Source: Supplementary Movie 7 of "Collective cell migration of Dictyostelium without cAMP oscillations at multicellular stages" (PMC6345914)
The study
The authors use a fluorescent sensor to follow cytosolic cAMP in the social amoeba Dictyostelium discoideum as starved single cells go through development, and ask how cAMP signalling relates to collective cell movement at each stage.

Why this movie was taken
It shows a mutant, acaA-null, which lacks the adenylyl cyclase (ACA) that makes cAMP in response to external cAMP, so its cells cannot relay the signal. The starved cells are in developmental buffer and receive pulses of cAMP added from outside. The protocol is 30 nM every 6 min for 4 h, then 30 µM every 60 min for more than 12 h; the film is probably from the second phase, but this is not stated. Left: DIC. Right: Flamindo2 (green), a cytosolic sensor that gets dimmer when cAMP rises. Confocal microscope, one frame per minute for 8 h; the printed clock reads hours:minutes. Scale bar 100 µm.

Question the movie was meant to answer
How do cells lacking ACA behave and arrange themselves over time when given external cAMP pulses, and does their Flamindo2 signal change over time, and if so how?

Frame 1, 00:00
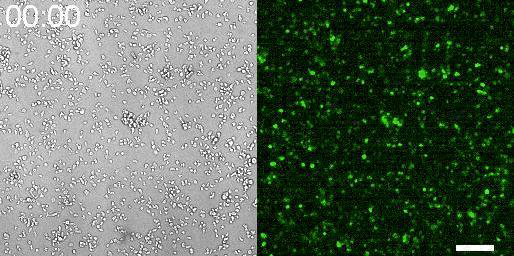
These are starved Dictyostelium amoebae, which normally gather by passing a cAMP signal from cell to cell. In wild-type cells, extracellular cAMP binds the receptor cAR1, which steers movement through G proteins and also activates ACA. ACA makes new cAMP, some of which acts inside the cell on PKA, while the rest is secreted to excite neighbours. Phosphodiesterases then clear the signal, so it travels as waves that draw cells into streams and mounds.

The acaA-null cells lack that relay step. They should still sense cAMP, and the added pulses can substitute for the missing signal in switching on developmental genes, including those for adhesion. But a pulse added to the bath probably offers little lasting direction. The experiment therefore asks how far cells can organise without their own waves, and whether cytosolic cAMP still changes, for instance through the other cyclases, ACB (AcrA) or ACG.

At this point most cells are single or in twos and threes, many rounded or only slightly elongated, with a few small loose clumps and no streams. Some cell-cell contact therefore already exists. Flamindo2 brightness differs greatly between cells, probably because expression and focus vary; cAMp changes can be judged only by following brightness over time.

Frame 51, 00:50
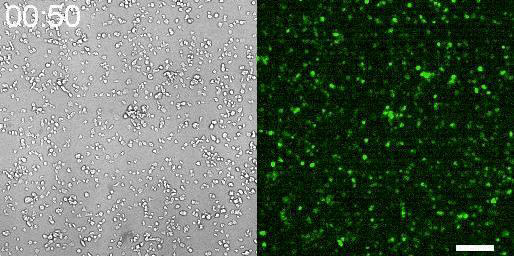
The cells stay motile but do not gather, as expected if each amoeba crawls without a relayed signal telling it where its neighbours are. Over 50 minutes single cells and pairs change position and regroup, yet they remain spread over the whole field with no streams and no shared direction of travel. The largest clump, near the middle, persists but keeps changing outline as its cells rearrange, and some smaller clumps loosen while others form. Adhesion therefore seems to hold cells for a while after they meet, but not firmly; chance encounters could explain this without any attraction.

Flamindo2 shows no lasting, field-wide dimming and no dim band crossing the population, so there is no sign here of a cAMP wave or a sustained cytosolic rise. Individual cells brighten and fade, but movement through the focal plane could do that. A response lasting only a few minutes could fall between the moments compared, and no pulse time is marked.

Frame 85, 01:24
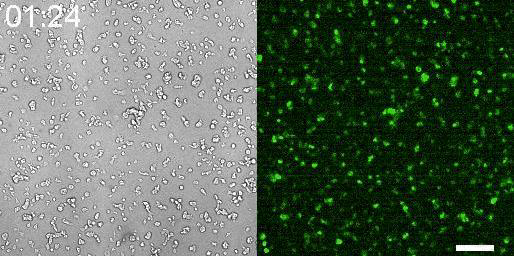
The cells are now sorting into many small, tighter clusters, a local gathering that needs no relay. Singles and pairs, separately outlined at 00:50, gradually merge with near neighbours, leaving fewer isolated cells, clearer gaps, and compact groups roughly 20–30 µm across. In the central clump, too, cells that were outlined one by one lose their separate edges by about 01:00 and join into an arched mass about 60 µm long. It does not round up: a lower piece has split off by about 01:09 and is only loosely rejoined at 01:24. No streams form and the clusters share no direction, so each probably collects only the cells that wander into it.

Contacts now seem to last longer than I suggested at 00:50. In other work, acaA mutants fail to express the adhesion genes csaA and tgrC1 that cAMP normally induces [PMC4739590], and tgrC1 (lagC) responds to high cAMP but not to nanomolar pulses [PMC3316131]. Added cAMP could therefore be restoring adhesion; short-range attraction is not excluded.

Flamindo2 shows no field-wide dimming and no travelling dim band. The brightest areas gain a few per cent as clusters form, which stacked cells alone could produce, so this is not evidence that cAMP has fallen.

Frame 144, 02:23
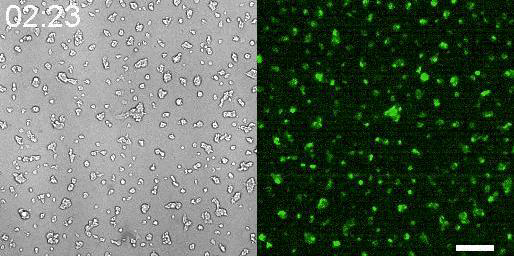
Local clustering continues and then slows, as expected when each group gathers only the cells within reach and no relayed wave recruits from farther away. Loose neighbours join into compact groups mostly by about 02:00, after which many groups largely hold their positions. Fewer single cells remain and the gaps are wider, but the clusters are still small, many about 20–30 µm across, and scattered over the whole field. Some are short chains or irregular clumps, but none link into streams.

The central clump stays in place and packs into a denser mass about 50 µm wide. Such persistence supports firm adhesion, probably helped by genes that the cAMP pulses induced, though short-range attraction remains possible.

Flamindo2 shows no sustained dimming and no dim band moving between clusters. The central clump gives a fuller, brighter signal, which packing can explain. If the hourly pulses were running, one probably fell in this interval; any cytosolic cAMP response was not lasting, but a brief one could be missed.

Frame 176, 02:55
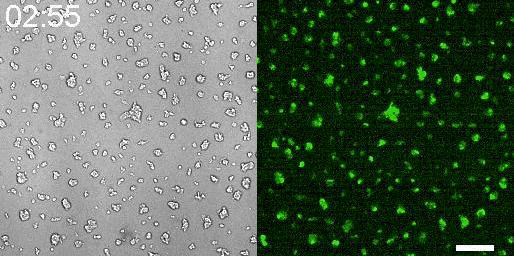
The groups are now mainly compacting, as neighbouring cells strengthen their contacts and pull together. A stretched group above and to the left of the central clump shortens between about 02:34 and 02:50 into a rounded mass, and on the right a short row of cells draws into one compact group by about 02:39. Cell-cell adhesion combined with contraction of the actomyosin cortex could cause this rounding, probably without a cAMP gradient, though short-range attraction could also contribute.

The central clump stays anchored but irregular, its edge cells still extending and shifting, so adhesion has not stopped motility. Single cells and small groups remain in the gaps, and no streams connect the clusters, consistent with recruitment that stays local without relay.

Flamindo2 shows no sustained dimming across the population and no travelling dim band. The compacted groups look fuller, which cell packing explains without a fall in cAMP.

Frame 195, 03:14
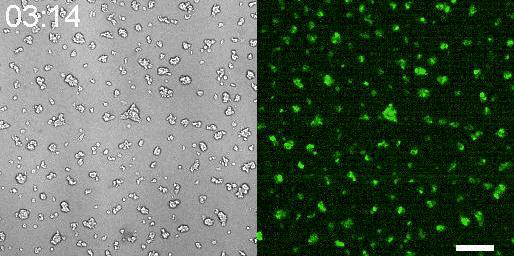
The groups are now moving and fusing as units, so local gathering has gone beyond collecting single cells. Above and to the right of the central clump, two small neighbouring groups meet by about 03:04 and form one mass by 03:08. Nearby, a rounded group loosens, moves roughly 40 µm toward a smaller one and joins it by about 03:11. At the lower right, two groups also come into contact. Cells within a group are probably still crawling while adhesion holds them together, so the whole group is dragged along. Compaction is not final, because some rounded groups become lobed again.

Mergers occur between close neighbours in differing directions, which fits chance contact plus adhesion, though short-range attraction remains possible. The central clump stays put and draws in its projections. A loose row of groups beside it remains separated, so it is not a stream.

Flamindo2 shows no travelling dim band. The whole field brightens by a few per cent to about 02:57 and falls back by about 03:04, but the cell-free background rises and falls with it, so this probably reflects illumination or medium rather than a cAMP change; fused groups look larger without implying one either.

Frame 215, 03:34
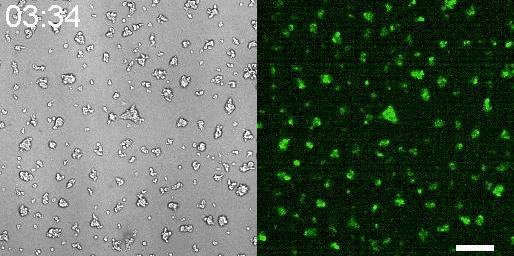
Neighbouring groups continue to pool their cells, so aggregates grow by short, local mergers instead of by relayed recruitment. To the left of and slightly below the central clump, two groups about 35 µm apart draw together, link up by about 03:23 and form one mass by 03:27. That closing speed, a few µm per minute, is within crawling range for single amoebae in other work, so active migration probably suffices. On the right, two stacked groups likewise join into one elongated mass by about 03:29.

Contact does not always bring fusion. Just below the first pair, two other groups crawl together and touch at 03:24, but come apart within a minute or two and are about 40 µm apart, centre to centre, by 03:27. A brief touch therefore does not guarantee a lasting bond. At the lower right, a large rounded mass still has a distinct smaller group beside it. The loose row beside the central clump resolves into fewer, separate groups, confirming that it was not a stream. The central clump stays anchored, while a small group nears its left edge.

Flamindo2 shows no sustained dimming or travelling band, so these mergers proceed without a detectable lasting cAMP rise. Short-range attraction remains possible.

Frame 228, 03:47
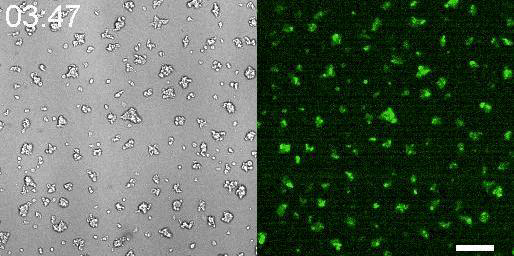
Contact between neighbouring groups again leads to mixed outcomes, some meetings ending in fusion and others in parting. Above and to the right of the central clump, a small group joins its larger neighbour by about 03:43, forming one lobed mass. Below and to the right of the clump, two loose groups become one by 03:47. Directly below the clump, however, a small bright group is linked to its neighbour by a short chain of cells from about 03:36 to 03:42, then pulls free and moves on, ending roughly 40 µm from where it began. Adhesion probably has to outcompete the cells' own crawling before an encounter becomes lasting; differences in adhesion between groups could also matter.

Elongated groups near the left and right edges shorten, while a rounded one at upper left becomes lobed and shifts, so cells keep remodelling their aggregates. The small group beside the central clump stays close without joining, so a strong pull toward the largest mass is not evident.

Flamindo2 shows no population-wide dimming or travelling dim band, and no streams form.

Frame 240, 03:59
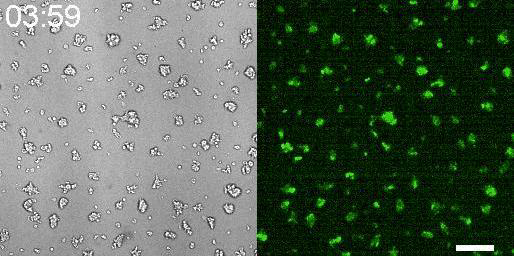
Delayed fusion is now completing: groups that stayed beside each other without merging can still become one mass. At the lower right, the large aggregate and its smaller companion, still distinct at 03:34, join by about 03:51; the companion's cells keep projecting until about 03:55, and the joined mass becomes compact by 03:57. Near the top, above the central clump, neighbouring groups form an elongated mass by 03:51 that becomes round by 03:55. Two groups near the right edge combine by 03:59. Cells probably gain contacts first, then adhesion and cortical tension round the joined mass over a few minutes.

The small group left of the central clump is now linked to it by a narrow bridge of cells. It has not been absorbed, and this short bridge is not a stream. Above and to the right, a lobed aggregate compacts while two groups below it remain separate.

Flamindo2 shows no lasting population-wide dimming or travelling dim band, so there is no sign of a sustained cAMP rise accompanying these fusions.

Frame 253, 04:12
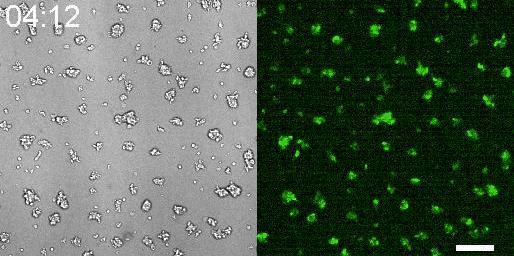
Fusion between neighbours now runs in parallel across the field, so cells are passing into fewer, larger aggregates without a common centre. Right of the central clump, two groups touch by about 04:03 and are one by 04:08. On the left, three neighbouring pairs also combine, the slowest by about 04:10. The side group bridged to the central clump at 03:59 draws in its loose trailing cells and becomes a broad lobe, so adhesion is converting a narrow contact into a firm one.

At the lower right, a group below the large aggregate crawls up almost to its edge by about 04:02, then backs away some 30 µm by 04:06, turns round and meets its flank by 04:12. A near miss, a retreat and a return suit undirected crawling with adhesion on contact better than steady attraction, although a short-range cue acting late remains possible.

Flamindo2 shows no lasting population-wide dimming or travelling dim band, so fusion still proceeds without a detectable sustained cAMP rise.

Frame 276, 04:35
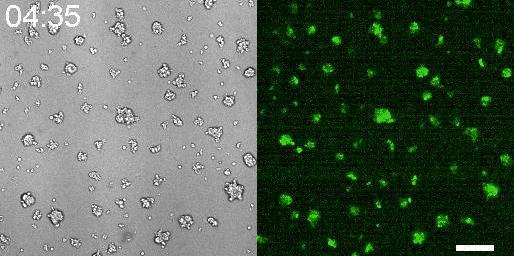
Aggregates keep growing by pairwise fusion, with larger groups gaining most visibly because smaller, mobile ones reach them. A loose group above the central clump crawls down, touches it by about 04:24 and is absorbed by 04:31; the clump's side lobe also draws in. At lower right, the large aggregate takes in its left-hand neighbour by about 04:20. A chain below it shortens, crosses a gap of roughly 40 µm and joins by about 04:24. Three other mergers nearer the bottom are complete by 04:31.

Large masses probably move less because their cells pull in different directions. Near the top, a group travels about 70 µm from 04:24 to touch its neighbour by 04:35. These fairly direct approaches weaken the 04:12 case against attraction, though picking out groups that met favours direct-looking paths. Some fused masses stay lobed, so edge cells remain active.

Flamindo2 shows no sustained population-wide dimming or travelling dim band, and no streams form.

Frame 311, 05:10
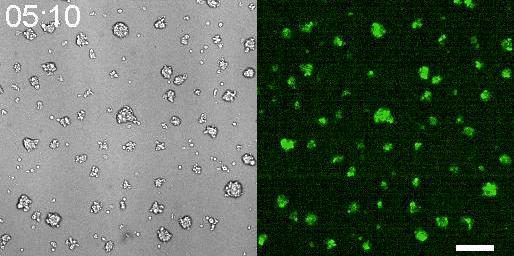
Fusion has slowed, and the joined aggregates now mainly consolidate. The groups that had just come into contact near the top become one lobed mass by 04:41, which is round by 04:47 and stays so. At lower right, the star-shaped large aggregate draws in its projections, probably as adhesion and cortical tension pull edge cells inward. Rounding is reversible, though: an aggregate at upper left loosens and crawls about 50 µm sideways, mostly between 04:47 and 04:58.

Small groups still join larger ones. Beside the large left-hand aggregate are two small groups. The nearer one crawls toward it while the aggregate puts out a lobe on that side; they meet by about 04:57, and the newcomer is absorbed by 05:04. The farther one stays where it is. Below and to the left of the central clump, a group that has put out a projection by 04:52 compacts by 04:58. Three neighbours above and to the right of the central clump stay separate throughout. Groups at similar short distances therefore fare differently, which suggests that fusion depends on whether cells happen to reach each other and hold, rather than on a strong, steady pull; a short-range cue is not excluded.

Flamindo2 shows no lasting population-wide dimming or travelling dim band; the rounded masses keep a strong signal.

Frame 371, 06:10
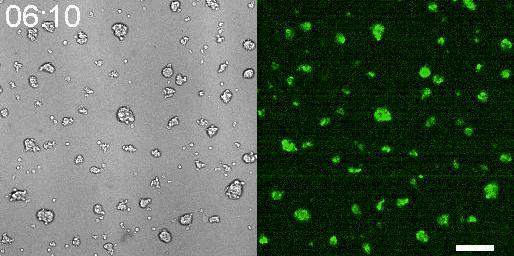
Fusion has become rare: over a full hour the aggregates mostly remodel and wander in place. The clearest merger, at lower left, needs several attempts: a small loose group touches a large rounded aggregate at about 05:20, draws back, nears it again at 05:30 and is clear of it at 05:35, then holds from about 05:40 and is absorbed by 05:50. Contact alone is therefore not enough; adhesion probably has to win against the cells' own crawling. The central clump draws in its trailing projection and rounds, probably through adhesion and cortical tension.

Another lower-left aggregate elongates and moves roughly 40 µm outward by 05:30, then partly returns, so its cells still crawl without a lasting heading. The three neighbours above and to the right of the central clump remain distinct, as does the small group beside the large left-hand aggregate. Sparse encounters, weak contacts and weak long-range guidance could explain this plateau. The near-top mass I called round at 05:10 has extended a lobe by 06:10, so rounding is not an endpoint.

Flamindo2 shows no sustained population-wide dimming or travelling band. If pulses were hourly, about one fell here, yet no field-wide dip of more than about 4% lasting a few minutes appears; a weaker or unsynchronised response could be missed.

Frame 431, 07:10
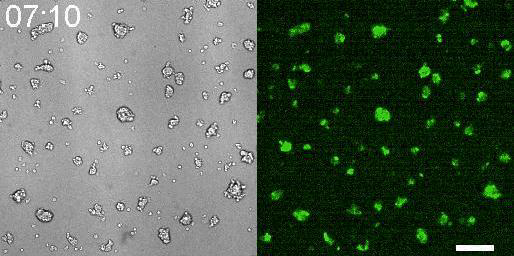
The population remains on its plateau: aggregates hold together and remodel, but rarely gain neighbours. The clearest merger is at upper left, where two adjacent groups reach out and touch by about 06:22 and are one mass by about 07:00. It is still elongated at 07:10, whereas earlier pairs rounded within minutes, so active crawling probably still opposes adhesion and cortical tension.

Encounters also fail. To the right of the central clump, a small group stretches into a chain that touches a larger aggregate's protruding edge at about 06:40, then shortens and withdraws by 06:47. So the stall is not only a lack of meetings; contacts may be too weak to hold. The three neighbours above and to the right of the central clump stay distinct, as does the small group beside the large left-hand aggregate, even though that group compacts by 06:30. Persistent separation over such short gaps argues against strong, steady attraction. Motility has not failed: near the top right, a group moves about 45 µm by 06:20 and then lingers. The large lower-right aggregate, rounded at 06:10, extends projections from about 06:30.

Flamindo2 shows no sustained population-wide dimming or travelling band, and no streams form, so the stall occurs without a detectable lasting cAMP rise; brief local responses could be missed.

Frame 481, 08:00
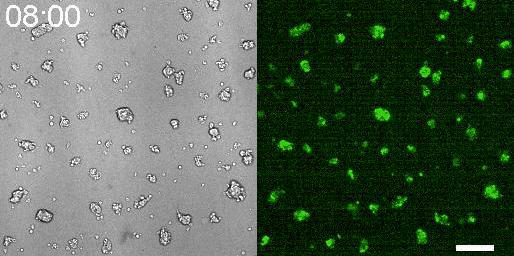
The population ends on its plateau: adhesion keeps the aggregates together while their cells keep crawling, and no large aggregates fuse. Compaction and spreading run side by side. Below the long upper-left aggregate, a stretched group draws into a compact mass by about 07:27, and a small group to the right of the central clump rounds by 07:35. The large left-hand aggregate does the reverse, flattening from 07:35 and staying irregular. The long aggregate never rounds, so cortical tension does not always win.

Of the three neighbours above and to the right of the central clump, the upper two become bridged by a few cells from about 07:46, but each keeps its own outline to 08:00; the third remains apart, as does the small group beside the left-hand aggregate. Long-delayed contact can still form, then, without yet becoming fusion. Without relay, the cells stop at scattered clusters, with no streams or shared centre. Externally pulsed cAMP probably supports adhesion but supplies no lasting direction.

Flamindo2 eases down by a few per cent, gradually and without any travelling band; bleaching or flattening of aggregates could do this, so it is weak evidence for a cAMP rise. The absence of waves fits loss of ACA, but weak or local rises, or steady cAMP from other cyclases, cannot be excluded.

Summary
In wild-type *Dictyostelium*, cAMP binding to cAR1 guides movement and activates ACA, which makes the cAMP that relays the signal. acaA-null cells lack that step. In other work they stay an unaggregated monolayer when left to develop alone [PMC3316131], so added pulses can probably induce developmental genes, including adhesion genes, but give little lasting direction.

The amoebae begin mostly single or in small, loose clumps (00:00) and at first move without gathering. From about 00:50 to 02:23 they collect into many scattered clusters, which then compact (02:55). From about 03:00 to 05:00 neighbouring groups crawl, touch and fuse, and the number of separate bodies falls from about 170 to about 100. It then stays at roughly 90–100 until 08:00, while aggregates round up, loosen and wander. Contact often fails to last: groups touch and part at 03:24, 03:42, 05:20 and 06:40. Adhesion, crawling and cortical tension could together explain this, though short-range attraction remains possible. No streams, common centre or recognisable tips form. Flamindo2 shows no travelling band and no rhythm attributable to cAMP; its brightest areas gain about a third between 00:40 and 06:00, probably because cells pack and stack, then ease by a few per cent.

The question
The movie answers the behavioural part clearly. Cells lacking ACA stay motile and adhere, going from dispersed cells (00:00) through small clusters (02:55, 03:47) to fewer, separate aggregates (05:10, 08:00), without streaming or gathering at a common centre.

On Flamindo2, the signal does change, but slowly, and in step with clustering instead of in pulses. Followed minute by minute, the population shows no synchronous dip of more than about 4% lasting a few minutes, and no hourly pattern. The central and lower-right aggregates fluctuate by only about 2–3%. In the same study's wild-type film, a mound sampled at the same one-minute spacing swings visibly about every 4–5 minutes, so a wave of that size would have been seen here. A small bump near 02:57 also appears in the cell-free background and is probably not cAMP. Weak, unsynchronised or sub-minute rises, and steady cAMP from other cyclases, would go unseen, and pulse times are unmarked. Without unpulsed acaA-null cells filmed the same way, the movie alone cannot assign the clustering to the pulses. Nor are scattered clusters necessarily an end point: in the study's film of pulse-treated acaA-null cells on agar, an aggregate roughly 120 µm wide elongates into a migrating slug.

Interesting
1. Fusion stalls while cells still crawl: three neighbours near the central clump stay unfused from 05:10 to 08:00, two of them bridged by cells only from about 07:46. Failed contacts elsewhere show that rare encounters cannot be the whole reason; aggregates may lose adhesiveness or hold too weakly. The stall is clear, the cause uncertain. Compare merger rates with a random-encounter model, vary cell density, and push aggregates together.

2. Aggregate rounding is reversible: masses round within minutes, then become lobed or elongated again (the near-top mass, 05:10 to 08:00). Crawling may compete with adhesion and cortical tension, perhaps modulated by pulses. I am confident of the shape changes, not the mechanism. Time marked pulses against shape, and perturb myosin II or TgrB1/TgrC1.

3. Some single cells and tiny groups remain at 08:00. They may be poorly adhesive, less developed, or simply isolated; confidence is low because individuals were not tracked. Track them, use a *csaA* or *tgrC1* reporter, and place them beside aggregates.

